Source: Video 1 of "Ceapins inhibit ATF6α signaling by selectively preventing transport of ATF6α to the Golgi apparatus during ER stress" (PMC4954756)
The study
The authors use live imaging, fixed-cell staining and biochemistry in cultured human cells to ask how a class of small molecules, the Ceapins, affects ATF6α, a membrane-bound transcription factor of the unfolded protein response.

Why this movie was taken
It is the vehicle (DMSO) condition in a set of six movies; the others receive an ER stressor (thapsigargin), a Ceapin, or both. The cells are U2-OS human osteosarcoma cells stably expressing GFP-ATF6α at low levels. The single greyscale channel is GFP, which reports the location of the tagged protein and of any cleaved fragment that keeps the tag. Spinning disk confocal, 488 nm excitation, 37 °C, one frame per minute. The printed clock runs from −6 to 138 min; 0 is the frame just before vehicle was added. There is one panel, with no marker for the nucleus or any organelle. No scale bar is visible in the frames supplied.

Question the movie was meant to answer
Does the distribution of GFP-ATF6α within the cell change over time when only vehicle is added, and if so, how?

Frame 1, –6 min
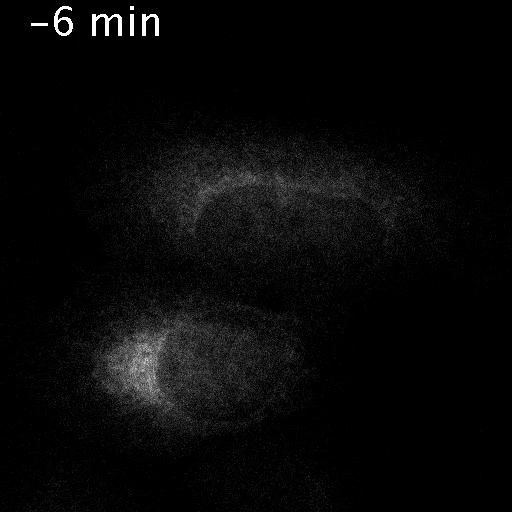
ATF6α is one of the ER's stress sensors, a transcription factor held in the ER membrane with its DNA-binding part facing the cytosol and its sensing domain in the lumen. From other work, when unfolded proteins accumulate, ATF6α leaves in COPII vesicles for the Golgi, where the site-1 and site-2 proteases cut it; the freed cytosolic fragment enters the nucleus and switches on chaperone genes such as BiP. Because the GFP can stay on that fragment, a responding cell should move signal from ER to Golgi to nucleus. These cells will receive only vehicle, so they test whether handling, DMSO or imaging alone moves the sensor.

Six minutes before that addition, both U2-OS cells appear to hold most of their ATF6α in the ER. The signal is diffuse around each nucleus, traces part of the nuclear edge, as expected for an envelope continuous with the ER, and leaves the nuclei darker. The upper cell's nuclear region is notched, so it may be lobed or two nuclei. The lower cell concentrates ATF6α in a broad patch on one side of its nucleus, probably thick, dense ER, though a Golgi pool cannot be excluded without a marker. The faint nuclear signal could be out-of-focus ER or a little cleaved fragment.

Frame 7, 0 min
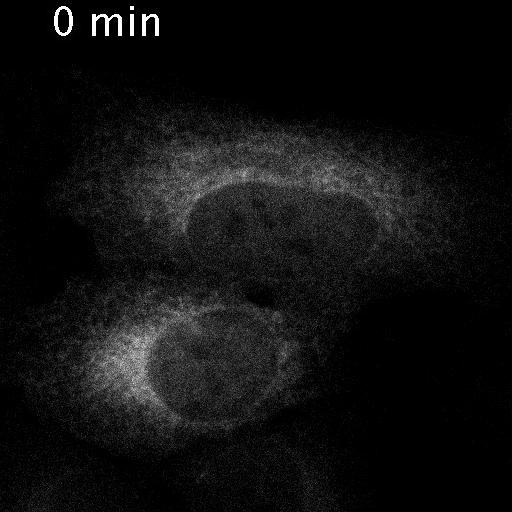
Both cells keep their ATF6α in the ER through the baseline, as expected if the sensor stays in the ER membrane while folding demand is met; in other work with a U2-OS line of the same kind, unstressed GFP-ATF6α overlaps the ER marker GRP94 [PMC4954757]. The overall brightening and sharpening comes in a single step between −6 and −5 min and then largely holds. It roughly doubles the upper cell's ER signal but barely changes the lower cell's dense patch, so it is almost certainly a focus change, not new protein. From −5 to 0 min the distribution is steady: ATF6α fills a fine cytoplasmic meshwork reaching toward the cell edges and rims the lower nucleus, marking ER and nuclear envelope. No compact Golgi-like cluster builds up, and the nuclei do not fill.

The better focus shows the upper cell with one elongated nucleus, gently indented along the side facing its densest ER. Its dim interior contains darker spots, probably nucleoli. Because out-of-focus ER would not outline them, some nuclear signal may be a small pool of cleaved fragment, or autofluorescence. The lower cell's dense patch persists, still most likely thick ER, and a short spur of ATF6α reaches from it over the nuclear edge, probably ER lying above or below the nucleus.

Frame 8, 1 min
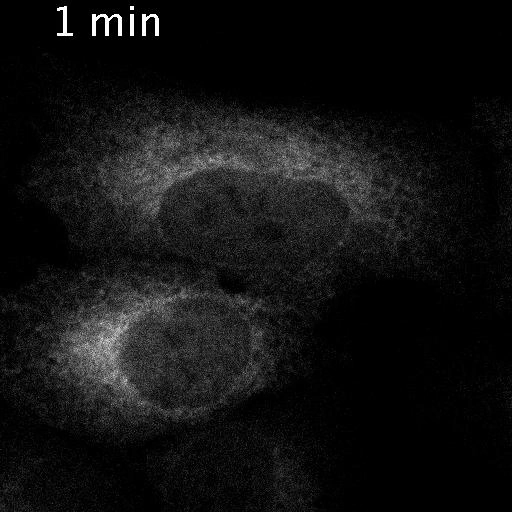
Both cells still hold ATF6α in the ER one minute after vehicle was added: it fills the cytoplasmic meshwork, rims the lower nucleus, and stays concentrated in the dense patch beside that nucleus. The two cells and the gap between them move together by nearly the same amount within a minute, so the dish or stage is probably shifting with the handling around the addition; the cells have not migrated or changed shape. No Golgi-like cluster forms, and neither nucleus gains signal relative to its surrounding ER.

The upper nucleus keeps the shallow indentation along its upper edge, and one probable nucleolus stands out more clearly, probably because the focal plane shifted slightly. In other work, stressed cells take many minutes to move ATF6α to the Golgi and nucleus, so this frame rules out only an immediate redistribution caused by handling.

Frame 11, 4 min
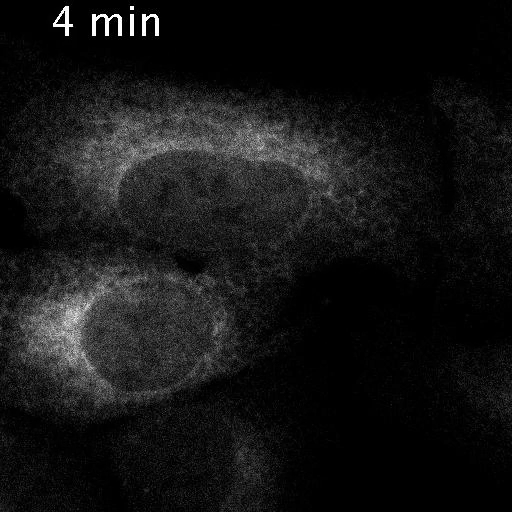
Both cells continue to keep ATF6α in the ER four minutes after vehicle, so neither the addition nor DMSO has yet triggered visible export. The sensor still fills the perinuclear meshwork, with thin strands, probably ER tubules, running outward from one end of the upper nucleus, and it stays densest beside the lower nucleus. Since 0 min the signal has risen by up to about a quarter in nuclei and ER alike. A shared rise over a few minutes, while the dish is shifting, fits a change of focus better than protein moving between compartments. Both nuclei remain darker than the dense ER beside them, with no clear relative gain that would suggest cleaved fragment accumulating.

On the far side of the lower nucleus from the dense patch, a short stretch of ATF6α at the nuclear edge stands out and changes shape from minute to minute without steadily growing. It is probably ER folding against the envelope or moving through the focal plane; a small Golgi element is possible but cannot be identified without a marker.

The cells and their neighbours shift together until about 3 min, and the sideways movement then pauses, as expected of a dish settling after the addition and not of migration.

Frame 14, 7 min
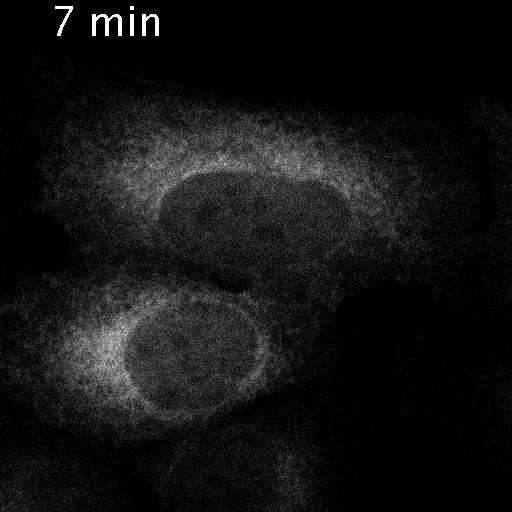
Both cells still keep ATF6α in the ER seven minutes after vehicle, with no sign of transport to the Golgi. The sensor fills the perinuclear meshwork and stays densest on the same side of the lower nucleus, so the ER keeps its arrangement as the field drifts. The nuclei remain darker than that ER and gain nothing relative to it, which argues against rising release of cleaved fragment. Darker spots, probably nucleoli, still interrupt the faint signal in the upper nucleus.

On the far side of the lower nucleus, the changeable stretch of ATF6α now reads as a smooth arc along the nuclear edge. That favours nuclear envelope and adjoining ER over the small Golgi element considered earlier. The strands beyond the upper nucleus are less distinct and the signal is slightly softer and dimmer, more likely from a focal shift, perhaps with some bleaching, than from loss of ER tubules or protein. The small gap between the cells flattens gradually, either because their margins are shifting slightly or because the focal plane is.

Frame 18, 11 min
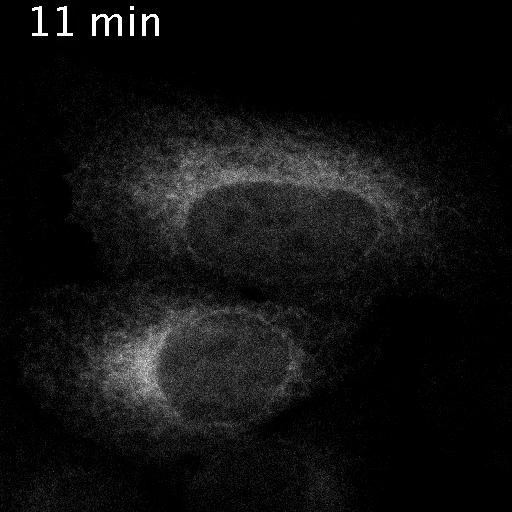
Both cells still keep ATF6α in the ER at 11 minutes, so vehicle has set off no visible export to the Golgi or release to the nucleus. The sensor remains densest on the same side of the lower nucleus, no compact juxtanuclear cluster forms, and both nuclei stay darker than the ER around them.

The envelope of the upper nucleus now shows as a thin line of ATF6α along its sides, where the edge was hard to see at 7 min, and fine strands reappear beyond its end. Their return supports the view that a focal shift had hidden these ER tubules. On the far side of the lower nucleus, the smooth arc again breaks into short, uneven strands that merge with the nearby meshwork. This fits peripheral ER meeting the envelope, partly remodelling and partly moving through focus, better than a growing Golgi element. The cells keep drifting together, with their nuclei little changed in shape.

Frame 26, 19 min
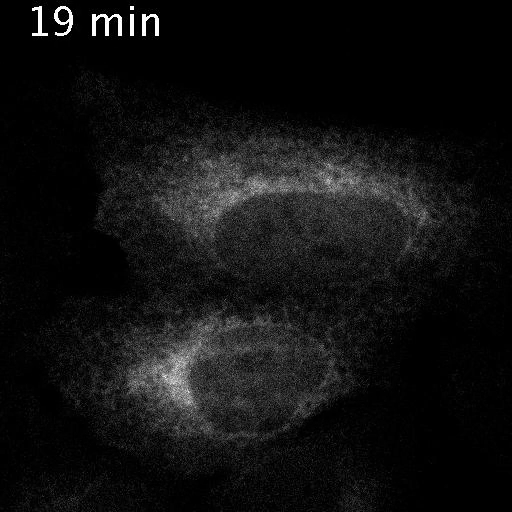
Both cells still keep most ATF6α in the ER at 19 minutes, and neither nucleus gains signal relative to the ER around it, so vehicle has not visibly triggered cleavage. What changes is membrane shape: from about 14 minutes, a line of ATF6α extends from the lower cell's dense ER patch across one side of its nucleus, inside the outer rim, and it persists to 19 minutes. The nuclear envelope has probably folded or become grooved, carrying sensor-bearing membrane with it; an ER sheet crossing over or under the nucleus would look similar. A linear structure joined to the ER does not suggest soluble fragment filling the nucleoplasm.

The dense patch narrows against the nucleus, and the upper cell's perinuclear ER looks more uneven. Both probably reflect ER remodelling or focus, though early Golgi accumulation cannot be excluded without a marker. The small gap between the cells closes by about 16 minutes, probably as their thin margins spread or overlap, while the shared drift continues.

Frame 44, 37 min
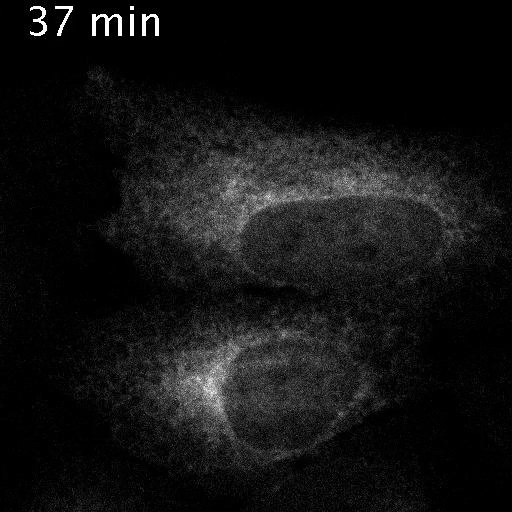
Both cells still retain ATF6α in the ER at 37 minutes. In other work, strong stressors drive ATF6α to the Golgi within tens of minutes, so its absence from any distinct new cluster now carries more weight than it did earlier. The sensor stays densest against the same side of the lower nucleus and in the ER capping the upper one. Neither nucleus gains on its surrounding ER, so nothing suggests rising release of cleaved fragment.

ATF6α now traces the upper nucleus's envelope along the side facing its neighbour, and a narrow gap reopens there from about 28 minutes. The thin cell margins have probably pulled apart slightly, or focus has shifted. The line across the lower nucleus fades, then a faint streak returns by 37 minutes; a passing ER sheet or changing focus now fits better than the stable fold suggested earlier. Both nuclei move farther than the upper cell's outer tip, so drift alone may not explain their displacement; some cell movement is possible.

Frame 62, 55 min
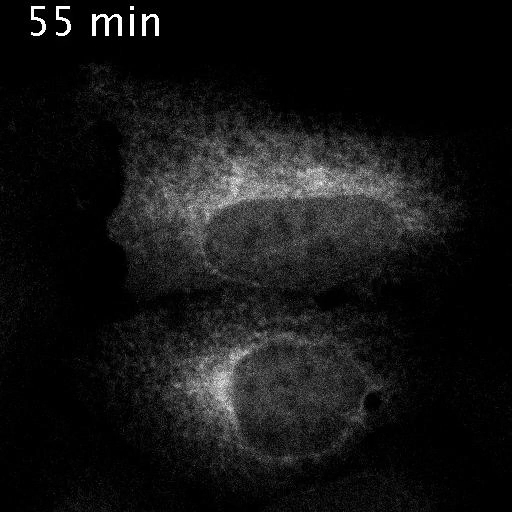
The upper cell abruptly pulls in one end, while both cells still keep ATF6α in the ER and nuclear envelope, so vehicle alone has not visibly triggered its release to the nucleus. Between about 39 and 43 min the end away from the notch retracts and the nucleus jumps toward the notched end by about a fifth of its own length, then stops. The notched end stays put and the lower nucleus shifts far less, so this is not drift. Its speed suggests elastic recoil after an adhesion gave way, or an actomyosin contraction.

The upper cell's dense ER and nucleus brighten together by about a quarter over the same few minutes, while the lower nucleus changes little. The cell has probably thickened or moved relative to the focal plane as it shortened; a shared rise does not indicate fragment moving from ER to nucleus. ATF6α then concentrates in two uneven patches along the upper nucleus; their changing outlines favour crowded or refocused ER, though a minor Golgi pool cannot be excluded.

The streak across the lower nucleus is gone by about 46 minutes, further weakening the stable-fold reading. Beside that nucleus, a compartment excluding ATF6α appears from about 51 minutes and is round by 54 to 55, with ER around it, probably a vacuole or macropinosome; a lipid droplet is possible.

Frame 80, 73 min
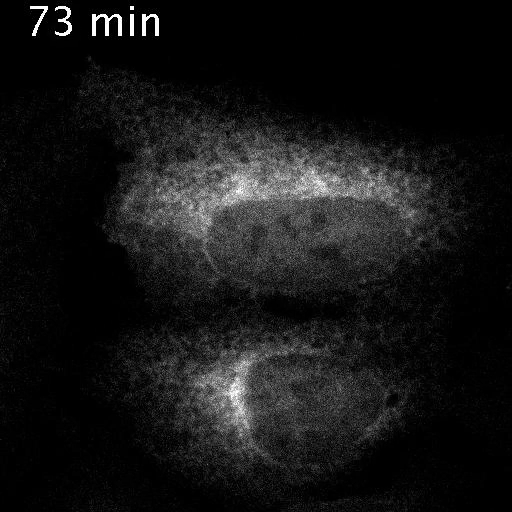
Both cells still hold most of their ATF6α in the ER and nuclear envelope at 73 minutes, so ER-to-nucleus signalling remains largely quiet under vehicle. The upper cell keeps brightening after its retraction, with the dense ER and the nucleus each up by about a tenth to a sixth since 55 min. Its probable nucleoli also stand out more sharply, so focus or cell thickness probably explains much of this, acting on a small nuclear pool that was already there. The nucleoplasm stays well below the dense ER beside it. The two dense patches along that nucleus keep their places and brighten no faster than the rest of the cell, which does not suggest selective delivery to the Golgi.

In the lower cell, ATF6α gathers into a tighter band against the nucleus, especially after about 64 minutes. ER sheets have probably been compacted or brought into focus, although a Golgi contribution remains possible. That nucleus moves gradually away from its neighbour while the upper one barely shifts, and the gap between the cells lengthens, suggesting cytoskeletal forces are repositioning the lower cell or its nucleus. The round ATF6α-free compartment stays beside this nucleus but looks smaller from about 64 minutes; it may be a shrinking vacuole or be leaving focus.

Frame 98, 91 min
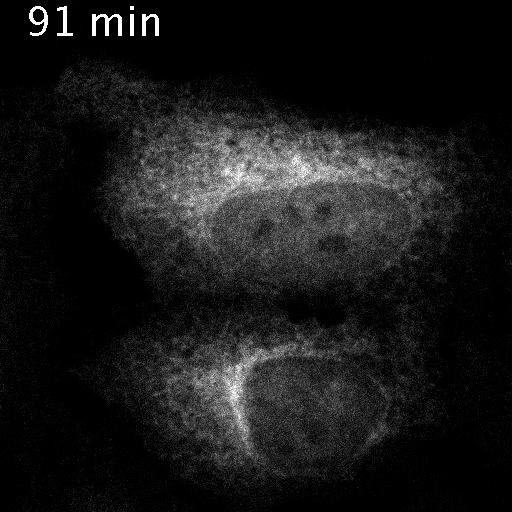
Both cells still hold ATF6α in the ER at 91 minutes, well past the tens of minutes in which strong stressors drive export in other work, so vehicle continues to leave the sensor largely inactive. The upper cell brightens further, mostly after about 85 min: its nucleoplasm gains about a sixth and its ER about a tenth. The probable nucleoli stay excluded, so some of that gain probably lies in the nucleoplasm, but the near-parallel rise does not show a shift from ER to nucleus. Its two neighbouring dense patches flicker and blend into a broader, mottled meshwork, which favours crowded ER over a filling Golgi. The lower cell keeps its tight perinuclear band, and its nucleus dims slightly while its ER does not, the opposite of what cleavage would produce.

The upper cell's pointed extension becomes blunter and broader, with ER reaching into it, probably as actin-driven spreading gives ER tubules new space. Its nucleus and nucleoli shift slightly away from the lower nucleus, which barely moves. The gap between the cells shortens from one end, probably as thin margins spread or overlap. Beside the lower nucleus, the round ATF6α-free compartment is lost by about 82 minutes; it may have collapsed, moved or left focus.

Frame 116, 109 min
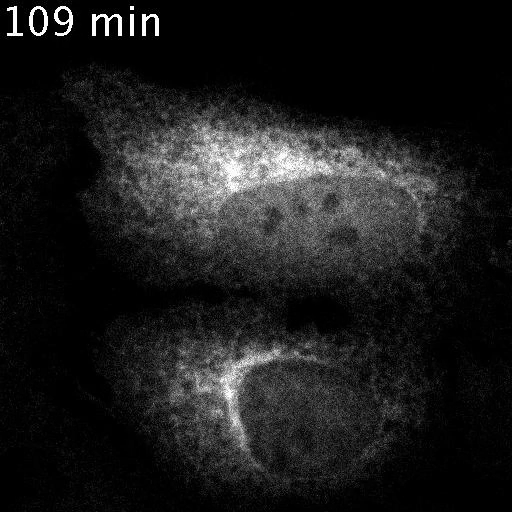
Both cells still keep most of their ATF6α in the ER at 109 minutes, but the upper cell crowds more of it into a cap beside its nucleus. The two patches there brighten steadily after 91 min and join into one dense zone, and the meshwork and nucleoplasm brighten with them; the nucleus and the brightest ER each gain about a fifth. The cell's total signal also rises although its outline hardly grows, so crowding of existing ER within the plane cannot be the whole explanation: cell thickening, a focal change or new protein must add signal. A Golgi contribution or some extra cleaved fragment cannot be excluded, but the nucleus stays well below the cap. The lower nucleus stays flat and that cell's ER gains only about a tenth, so the change belongs mainly to the upper cell and not to a general response to vehicle or illumination.

The upper cell spreads its notched end outward beneath the pointed extension, and its ER fills the new space, probably following actin-driven protrusion. Its nucleus and nucleoli shift the opposite way, while the lower nucleus moves slightly in the other direction, so drift alone cannot explain this. From about 103 minutes the intercellular gap lengthens again, suggesting the thin margins separate and meet repeatedly.

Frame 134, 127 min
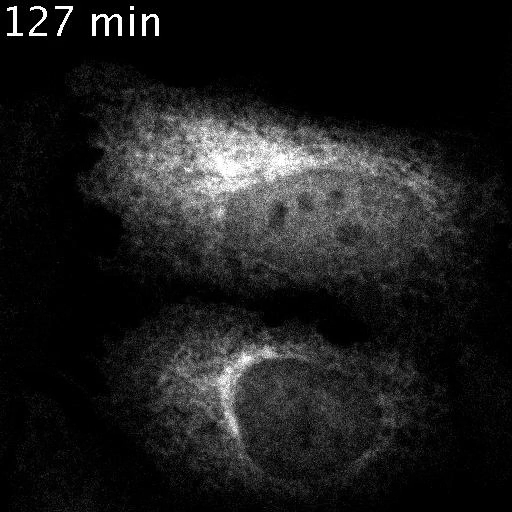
Both cells still keep ATF6α mainly in the ER and nuclear envelope at 127 minutes, so more than two hours of vehicle and repeated imaging have not visibly activated the sensor. The upper nucleus brightens by only about 7% over this interval, in step with the brightest ER, and levels off from about 118 min with its probable nucleoli still excluded, so no late surge of cleaved fragment is under way. ATF6α stays concentrated in the cap beside that nucleus, which merges into mottled meshwork and wraps further around the nuclear end. This favours crowded ER sheets, though a Golgi contribution remains possible. The lower cell keeps its perinuclear band, and its envelope shows more clearly on the opposite side, probably through focus.

The cell margins change most. From about 121 minutes, a second indentation cuts into the upper cell's recently spread end, probably by local actomyosin-driven retraction that takes thin ER with it. The intercellular gap opens into a nearly continuous cleft, so contact there remains unstable.

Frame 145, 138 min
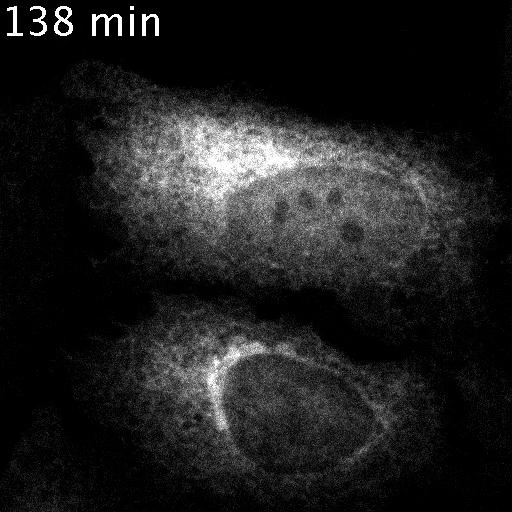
Both cells end the movie with ATF6α still mainly in the ER and nuclear envelope, so 138 minutes of vehicle and imaging caused no clear redistribution. The upper nucleus gains only a few per cent over the last interval, with the probable nucleoli still excluded. It is dimmer than the dense cap but brighter than the thin strip of ER facing its neighbour, and its signal falls off smoothly from the cap side to that strip. Freely diffusing fragment alone should fill a nucleus more evenly, so out-of-focus ER or a tilt of the cell probably contributes much of the light; a low, steady pool of fragment, or autofluorescence, would still explain why the nucleoli stand out.

The lower nucleus lengthens and tapers as its side bearing the dense band moves outward, probably under cytoskeletal tension or by rotating through focus. Its envelope becomes more continuous, while the band turns lumpy by 138 minutes; remodelled ER sheets seem likeliest, though Golgi elements remain possible. The upper cell's projection between its two indentations draws back, and the intercellular cleft extends farther, continuing the margin retraction.

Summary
ATF6α is a stress sensor anchored in the ER membrane. In other work, unfolded proteins send it to the Golgi, where proteases free a fragment that enters the nucleus and activates chaperone genes. In these two U2-OS cells, most of the sensor stays in the ER and nuclear envelope from −6 to 138 min, with no wave of transport to the nucleus. The brightening between −6 and −5 min is almost certainly a focus change, and the sideways shift around 0 to 4 min is the dish responding to the addition.

Within that compartment, the membranes rearrange. The lower cell's broad perinuclear patch narrows into a tight band, especially after 64 min, and is lumpy by 138 min. The upper cell retracts one end abruptly at about 39 to 43 min, its nucleus jumping toward the other end, and brightens by about a quarter as it does so. It keeps brightening to the end, so its ER cap more than doubles and its nucleus about triples from the baseline, while the lower nucleus stays nearly flat. ER crowding, cell thickening, focus or new protein could contribute. Meanwhile, the upper cell's margin spreads and then retracts from about 121 min, and the cleft between the cells closes and reopens, probably through cytoskeletal forces.

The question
The movie answers it partly. At the level of whole compartments, ATF6α does not visibly redistribute under vehicle: 4, 37, 91 and 138 min all show a reticular, ER-like signal with the nuclear envelope still marked. The companion stressor movie shows what a response looks like: compact clusters beside the nuclei by about 15 to 25 min, and peripheral ER and nuclear rim largely emptied by about 50 to 60 min. Neither happens here. The upper nucleus does brighten, but its cytoplasm rises two- to threefold with it, so this is not convincing transfer from ER to nucleus. Within the perinuclear region, the distribution does change: compare 4 with 91 min for the lower cell's band, and 37 with 138 min for the upper cell's cap. Without Golgi, ER or nuclear markers, and with one focal plane and two cells, minor Golgi delivery or low basal cleavage remains possible.

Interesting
The lower cell keeps its densest ATF6α on one side of the nucleus throughout, even as the patch tightens and turns lumpy. This could be polarised ER sheets or sensor cycling through a nearby Golgi; in the stressor movie, the compact clusters form within just such a dense patch. I am confident of the asymmetry, but unsure of its cause. Co-imaging ER and Golgi markers in z-stacks would separate these.

The upper nucleus holds a faint signal that leaves out dark spots, probably nucleoli, seen best at 91 and 138 min. The difference between nucleoplasm and spots grows about threefold, in step with the nucleus as a whole, so blur from ER above and below cannot explain it all. A small pool of cleaved fragment made without added stress is possible, but a thicker or better-focused nucleus would look similar; confidence is low to moderate. Untagged cells, site-1 protease inhibition and fragment immunoblots would test it.

The upper cell's total signal rises about two and a half times while its outline grows by only about a tenth, although repeated imaging should bleach GFP. The first step coincides with the retraction at about 40 min, and cells in another vehicle movie also brighten when they contract, so thickening or focus is likely to contribute. New synthesis or slower turnover could add to the long rise; confidence is low. Volumetric imaging beside an inert ER marker, with and without cycloheximide, would distinguish geometry from protein amount.

